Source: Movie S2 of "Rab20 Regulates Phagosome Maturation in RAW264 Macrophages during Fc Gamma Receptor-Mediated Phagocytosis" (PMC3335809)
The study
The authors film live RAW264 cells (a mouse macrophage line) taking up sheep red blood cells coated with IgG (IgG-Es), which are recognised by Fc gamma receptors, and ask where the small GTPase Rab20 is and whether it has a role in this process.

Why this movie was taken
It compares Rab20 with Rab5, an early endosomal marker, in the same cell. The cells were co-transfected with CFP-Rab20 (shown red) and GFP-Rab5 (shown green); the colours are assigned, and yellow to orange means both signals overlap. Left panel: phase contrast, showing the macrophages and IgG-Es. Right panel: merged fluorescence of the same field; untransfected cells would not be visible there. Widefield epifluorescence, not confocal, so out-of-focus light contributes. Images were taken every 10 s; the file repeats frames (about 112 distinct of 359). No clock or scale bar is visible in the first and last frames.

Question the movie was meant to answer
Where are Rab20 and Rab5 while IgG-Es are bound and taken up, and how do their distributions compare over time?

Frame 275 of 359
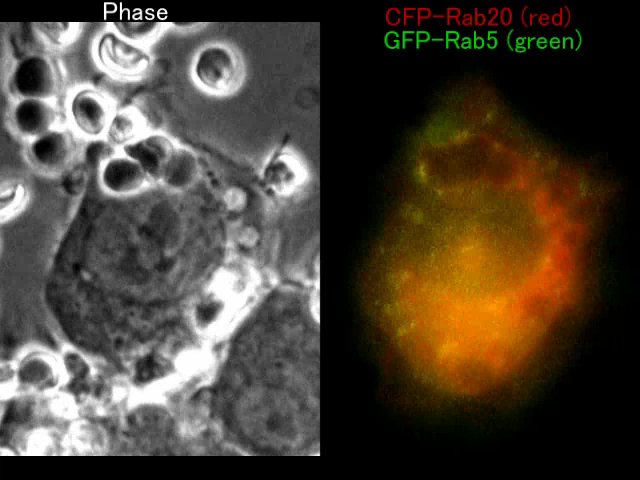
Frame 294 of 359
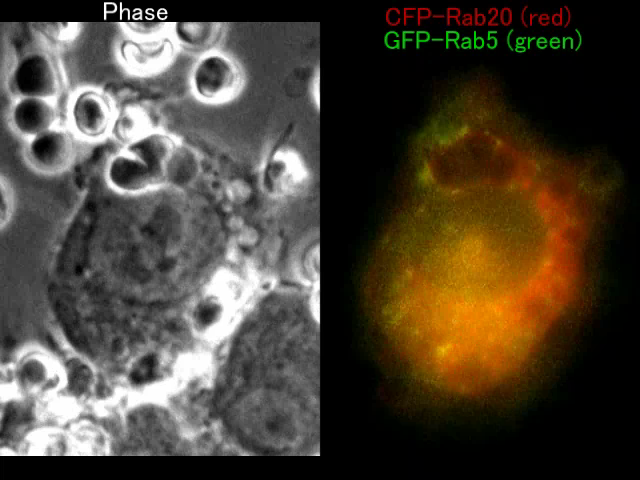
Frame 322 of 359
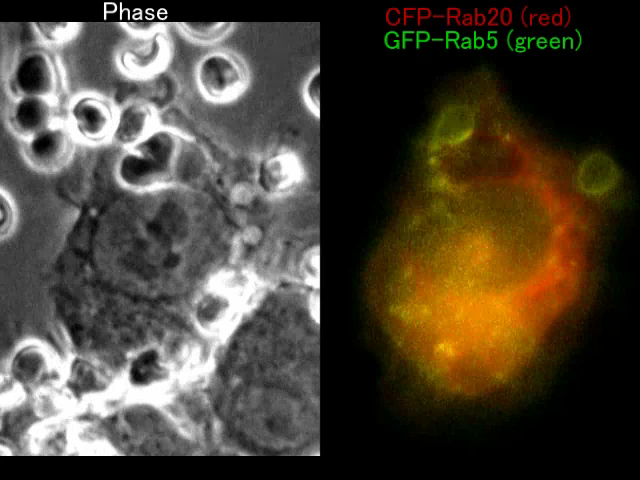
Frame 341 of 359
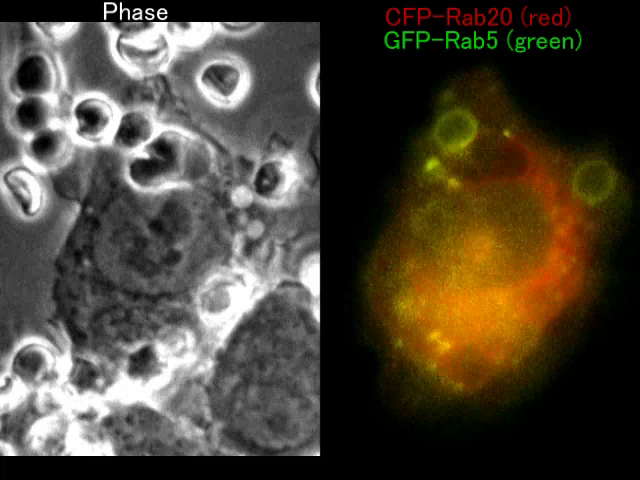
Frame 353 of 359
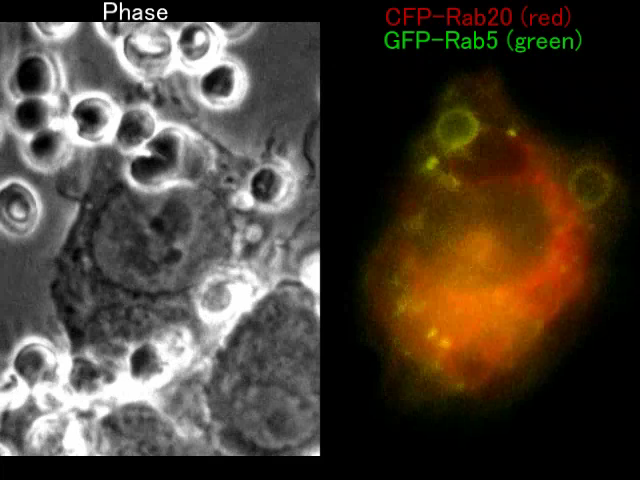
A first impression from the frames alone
The held erythrocyte abruptly turns into a persistent grey disc. Seen: a dark, flattened, bright-edged erythrocyte rounds up and becomes a larger, low-contrast disc between frames 252 and 272. It stays grey and fades to the end, while its neighbours remain dark in the same images. Known: loss of haemoglobin lowers an erythrocyte's refractive index and phase contrast. Inference: the erythrocyte lysed in one step, perhaps after its phagosome gained lytic content, rather than being digested gradually. Lysis in a particle that never showed a Rab5 ring but had a Rab20 collar would suit a more mature phagosome. Immune lysis or damage before sealing is also possible.

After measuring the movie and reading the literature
Some swallowed red cells change abruptly inside macrophages
In three of five films a red blood cell inside a macrophage loses its bright rim and becomes an even grey disc, in two of them within about 10–20 seconds, which suggests but does not prove that it burst inside its compartment.

No film here carries a content dye, a sealing test or a pH reporter, so rupture is inferred and its cause is untested.

The optical change is real. In the main movie a flat, dark, bright-edged erythrocyte becomes a larger, even disc without a halo between frames 256 and 275, two acquisitions, and stays so. The halo on its free side falls from 254 to 156 and the dark area rises from 140–238 to 550 px². Its neighbour and the empty field do not change. Its darkest part does not pale at that moment; fading comes slowly afterwards. A second erythrocyte pales gradually.

Across the five movies, 3 of about 16 followed erythrocytes changed clearly, and 2 of 16 abruptly. S4 is the best: in one to two acquisitions an angular cell becomes a smooth disc, 548 to 899 px², while the Rab20 shadow of its phagosome keeps its size. Fig. 4 shows that phagosome already had Lamp1. S1 is weaker: its halo declines for about 70 s before the final step, with no jump in area. S3 and S5 show none.

Lysis in a closed phagosome fits best. Haemoglobin released into the fluid gap would abolish the bright halo and leave one even disc of lower contrast. Swelling without rupture is a serious rival, since the darkest values hold at first and the S4 body later regains some halo. Rotation could explain S2 alone.

The first reader's idea that a mature compartment lyses its content is only partly in line. The S2 target has no distinct Rab5 ring and Rab20-coloured signal beside it from the first frame, and S4 has Lamp1. But a Lamp1-positive erythrocyte in S5 and a Rab7-positive one in S3 stay intact, so late markers are not enough. Shadows also merge around the S2 target at the time, a possible trigger or a widefield overlap. Unengulfed erythrocytes were not counted.

The paper shows examples unmarked in Figs 1, 2 and 4 and does not discuss them in the passages found; Fig. S2 plots only marker levels. Nearest is PMC5586347, which places erythrocyte breakdown in the phagolysosome at fixed times. What remains new is the abrupt time course of two events. Dye-loaded erythrocytes, an outside antibody and bafilomycin would decide.

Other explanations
1. Swelling to a sphere without rupture (about 25–30%): fits rounding, larger area, loss of the fluid gap, and the fact that the darkest values do not pale at once. Against: the later fading in S2 and the near-cytoplasm grey in S1. Phase alone cannot decide.
2. Flat erythrocyte turning face-on (about 8%): fits S2 alone. Against: free face-on erythrocytes keep bright rims; the S4 cell does not move.
3. Focus or drift of that cell only (about 3% in S2 and S4; about 15% in S1, whose neighbour also blurs after frame 1041).
4. Immune lysis or damage before sealing (about 10% for the S2 target): sealing not tested. Free erythrocytes were viewed but not tracked or counted, so the first reader's refuting test on unengulfed cells was not run.
5. Fusion of compartments: Rab5-positive shadows join at frames 247–265 and the target's shadow joins by 275–294. Possible trigger, or widefield overlap.
6. Repeated-frame artefact: excluded.

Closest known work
PMC5586347 (passages opened), the nearest: IgG-opsonised erythrocyte phagosomes, LAMP-1 on about 73% at 15 min chase, degradation placed in the phagolysosome. Same particle and pathway; fixed times, no timing of single-cell lysis in the passages read.
PMC3408460 (passages opened): ingested mouse erythrocytes in Lamp1-positive phagosomes, fixed times; no sudden change in the passages read.
PMC3335809 (source, opened): holds the images, does not discuss the change.
PMC11987960 (abstract only): live surfactant haemolysis outside macrophages.
PMC6773446, PMC6171960 (abstracts only): later haem handling.
Left as new: only the time course of single events at 10 s sampling. Breakdown of ingested erythrocytes is established knowledge. Six searches of open papers; older literature not reached.

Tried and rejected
Global focus, gain, background: rejected. Repeated frames: rejected. All-or-none for every event: dropped, S1 came out partly gradual. Constant compartment size as a general feature: narrowed to the S4 Rab20 channel. Lamp1 or Rab7 as sufficient for the change: rejected. Rab20-T19N link: not supported, since the non-expressing cell's erythrocyte also did not change. Discarded values: second S2 erythrocyte at 341–351 (track jumped); S4 neighbour ROI after frame 500 and S1 neighbour ROI after 1041 (drift). S4 neighbouring-cell rounding at frames 97–117 not counted because its halo persists.

